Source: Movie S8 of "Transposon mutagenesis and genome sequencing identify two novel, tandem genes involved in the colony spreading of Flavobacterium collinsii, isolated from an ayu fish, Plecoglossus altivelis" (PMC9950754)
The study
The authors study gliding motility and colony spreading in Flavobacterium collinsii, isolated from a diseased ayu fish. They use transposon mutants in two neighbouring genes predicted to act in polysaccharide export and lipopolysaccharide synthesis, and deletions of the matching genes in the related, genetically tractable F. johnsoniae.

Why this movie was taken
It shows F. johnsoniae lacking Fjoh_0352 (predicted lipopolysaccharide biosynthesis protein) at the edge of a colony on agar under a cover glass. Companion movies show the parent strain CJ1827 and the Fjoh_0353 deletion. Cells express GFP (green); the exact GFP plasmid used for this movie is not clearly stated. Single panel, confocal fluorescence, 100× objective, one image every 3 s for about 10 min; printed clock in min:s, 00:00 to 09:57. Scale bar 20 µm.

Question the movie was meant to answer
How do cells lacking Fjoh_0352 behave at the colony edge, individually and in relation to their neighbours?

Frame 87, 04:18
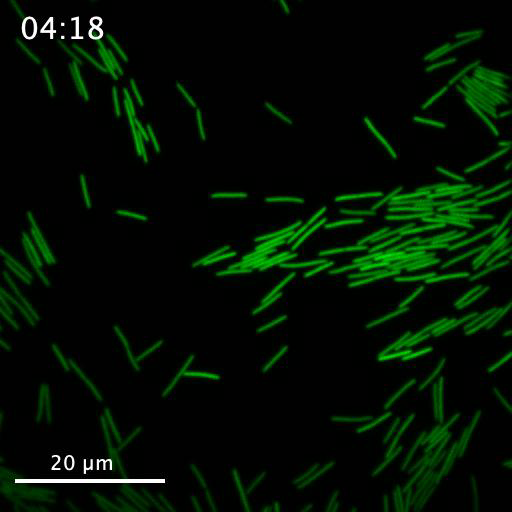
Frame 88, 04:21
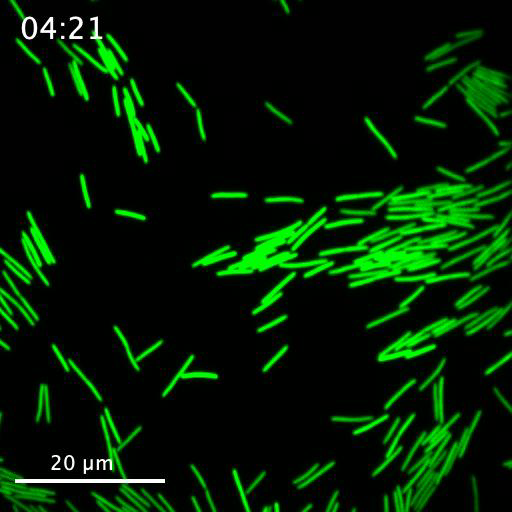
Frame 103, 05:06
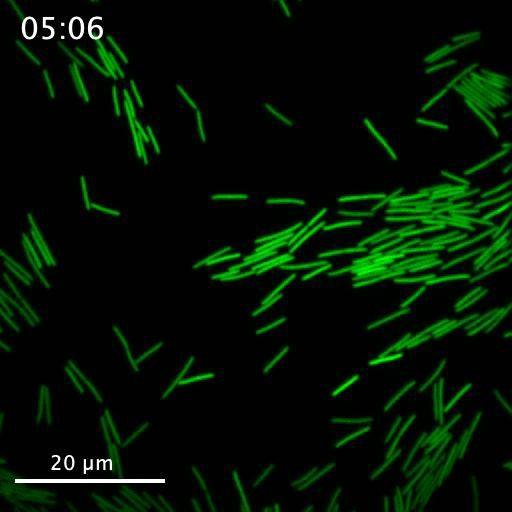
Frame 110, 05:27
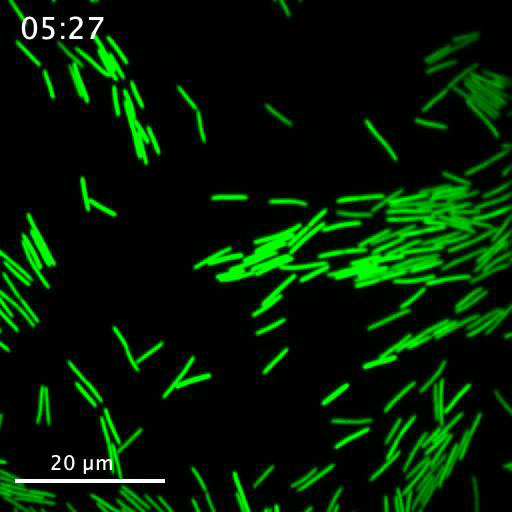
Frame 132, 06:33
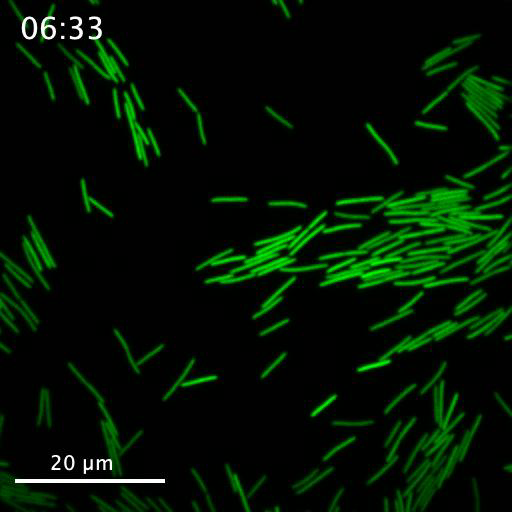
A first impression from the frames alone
After the leading pole is stopped, the cell body swings toward its neighbour but the alignment stops partway, leaving a lasting V. Seen: the fast cell reaches the lone rod by about 04:18, and by 04:30 its tail has swung so that it slopes the other way, nearer its neighbour's orientation. The rod from the stream makes contact by about 05:06 and swings over the next minute, narrowing the angle. Neither pair closes to side-by-side; both V shapes remain at 09:57. Inference: the front pole is held while remaining drive or a lateral adhesin force rotates the body, but side-to-side attraction is too weak to complete zippering. This incomplete alignment could be the single-contact form of the weak group coordination. Other cells do end up side by side, so it is not universal.

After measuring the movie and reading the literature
Gliding bacteria turn partway when blocked, then stall
In two collisions, a gliding mutant bacterium ran into a nearly motionless neighbour, slid about 1 to 1.5 micrometres along its side, turned about 20 degrees and stopped without lying alongside; one of the two then backed away and returned, and what turned or stopped them was not tested.

What could not be tested comes first. Cause needs matched isolated collisions in the parent, complemented strains and a force or adhesion measurement; none is available. The model test I could run does not separate the explanations.

What is seen is narrow. In 2 of 2 named pairs in the Fjoh_0352 deletion movie, a gliding cell meets a nearly still neighbour, turns about 20° towards it and stops: 62° to 39° in about 12 s, and 64° to 41° in about 54 s. The neighbours' axes vary only 0.1-0.2° over the plateaus and drift was removed, so this is real rotation.

The first reading needs three corrections. The leading pole is not held: in 2 of 2 the mover's own head slides 1.0-1.4 µm along the neighbour, which itself moves about 0.1 µm or less. In the second pair the head, not the tail, swings. Only 1 of 2 V shapes lasts: the first cell backs off nearly 2 µm, leaves a gap with no fluorescence at frames 140-155, then returns at 47°.

The likeliest account, at about 60%, is deflection along an obstacle followed by stopping. A towed-rod relation without attraction fits both turns to about 2°, but so do curves that ignore sliding, and in the second pair they do slightly better. Attraction is therefore unnecessary, not disproved. Adhesive traction or sticking remains possible, especially for the second pair. Why the cells stop is unknown, although the paper reports that most mutant cells are still or go back and forth and that moving cells are sometimes interrupted by immobile ones.

The comparison movies did not repeat the sequence: 0 of 2. In the Fjoh_0353 deletion a contact holds at 48-57° for nearly three minutes with no lasting turn, although that head itself slid about 0.5 µm early on, which counts mildly against the towed-rod account. In the parent a contact stays at 81-90° for 33 s, but the neighbour is gliding past, so it is no control. Over all fitted contacts the turn occurs in 2 of 4. A mutant-specific effect is neither shown nor excluded.

Alignment by head-to-side collision is known in Myxococcus, and fjoh_0352 mutants in liquid are suggested to interact more strongly, not less. The passages of the source paper that I read report no angles; its Figure S3 image could not be opened. What is left as new is the measurement of two contacts, so interest is low.

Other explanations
1. First reader's version, front pole held with attraction too weak to complete zippering (about 8%). Against: pole slides in 2 of 2; A leaves with a dark gap (1 of 2); angles later widen in 2 of 2 (39 to 47°, 41 to 44°). Not excluded: some weak lateral attraction, since time-only curves fit B equally well.
2. Side adhesion or active adhesin traction turning the body, then sticking (about 20%). For: B keeps its pole distance for nearly 5 min with a stable angle, and its turn is not better explained by sliding than by time. Against: A detaches; many cells not in contact are also still.
3. Mutant-specific failure to align (about 10%, overlaps 1 and 2). For: no matched parent contact was found that refutes it. Against: S9 and S7 contacts also stay unclosed, but one each and not matched.
4. Drift, focus or display artefact (under 2%). Against: neighbour axes vary only 0.1-0.2° over the plateaus, drift removed.

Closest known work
Nearest: PMC4550276 (opened, passages), Myxococcus xanthus: head-to-side collisions align cell pairs mechanically, substrate adhesion resists sideways displacement, reversals destroy clusters. Same: turning on head-to-side contact. Differs: organism, and the passages do not describe a cell stopping partway.
PMC8481357 (opened, passages): F. johnsoniae fjoh_0352 mutant in liquid forms hyper-merging microcolonies, suggested to have stronger cell-cell interactions. Differs: three-dimensional aggregates. It argues against simple weaker attraction, though conditions differ.
PMC8269157 (opened, passages): head-to-tail and side-to-side contacts at colony edges by electron microscopy. Differs: no collisions.
PMC7918930 (opened; word search gave no match).
PMC9950754 (source): moving cells interrupted by immobile ones.
Left as new: only the measured angles and slides of two contacts in this mutant.

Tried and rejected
- Held leading pole: rejected, the mover's own head slides in 2 of 2.
- Tail swing as main motion: rejected for B; A turns about its middle.
- Lasting V in A: rejected as stated.
- Drift: rejected. Local registration of lone rods failed when other cells entered, so whole-field drift was used.
- Towed-rod fit as proof of a purely mechanical turn: withdrawn. Slide-free curves fit as well in B.
- Parent T-contact as a matched control: withdrawn. The neighbour moved 2.9 µm and the pole almost none. Its fit is usable only to about frame 83.
- Parent fan: fit failed, by eye only.
- Drift for S9 and S7 was taken from patches judged still by eye, so lab-frame slides there are approximate.
- Other S8 contacts by eye: one cell passes pair A's rod and ends nearly beside another rod; one pole-to-pole V forms without an obvious turn.

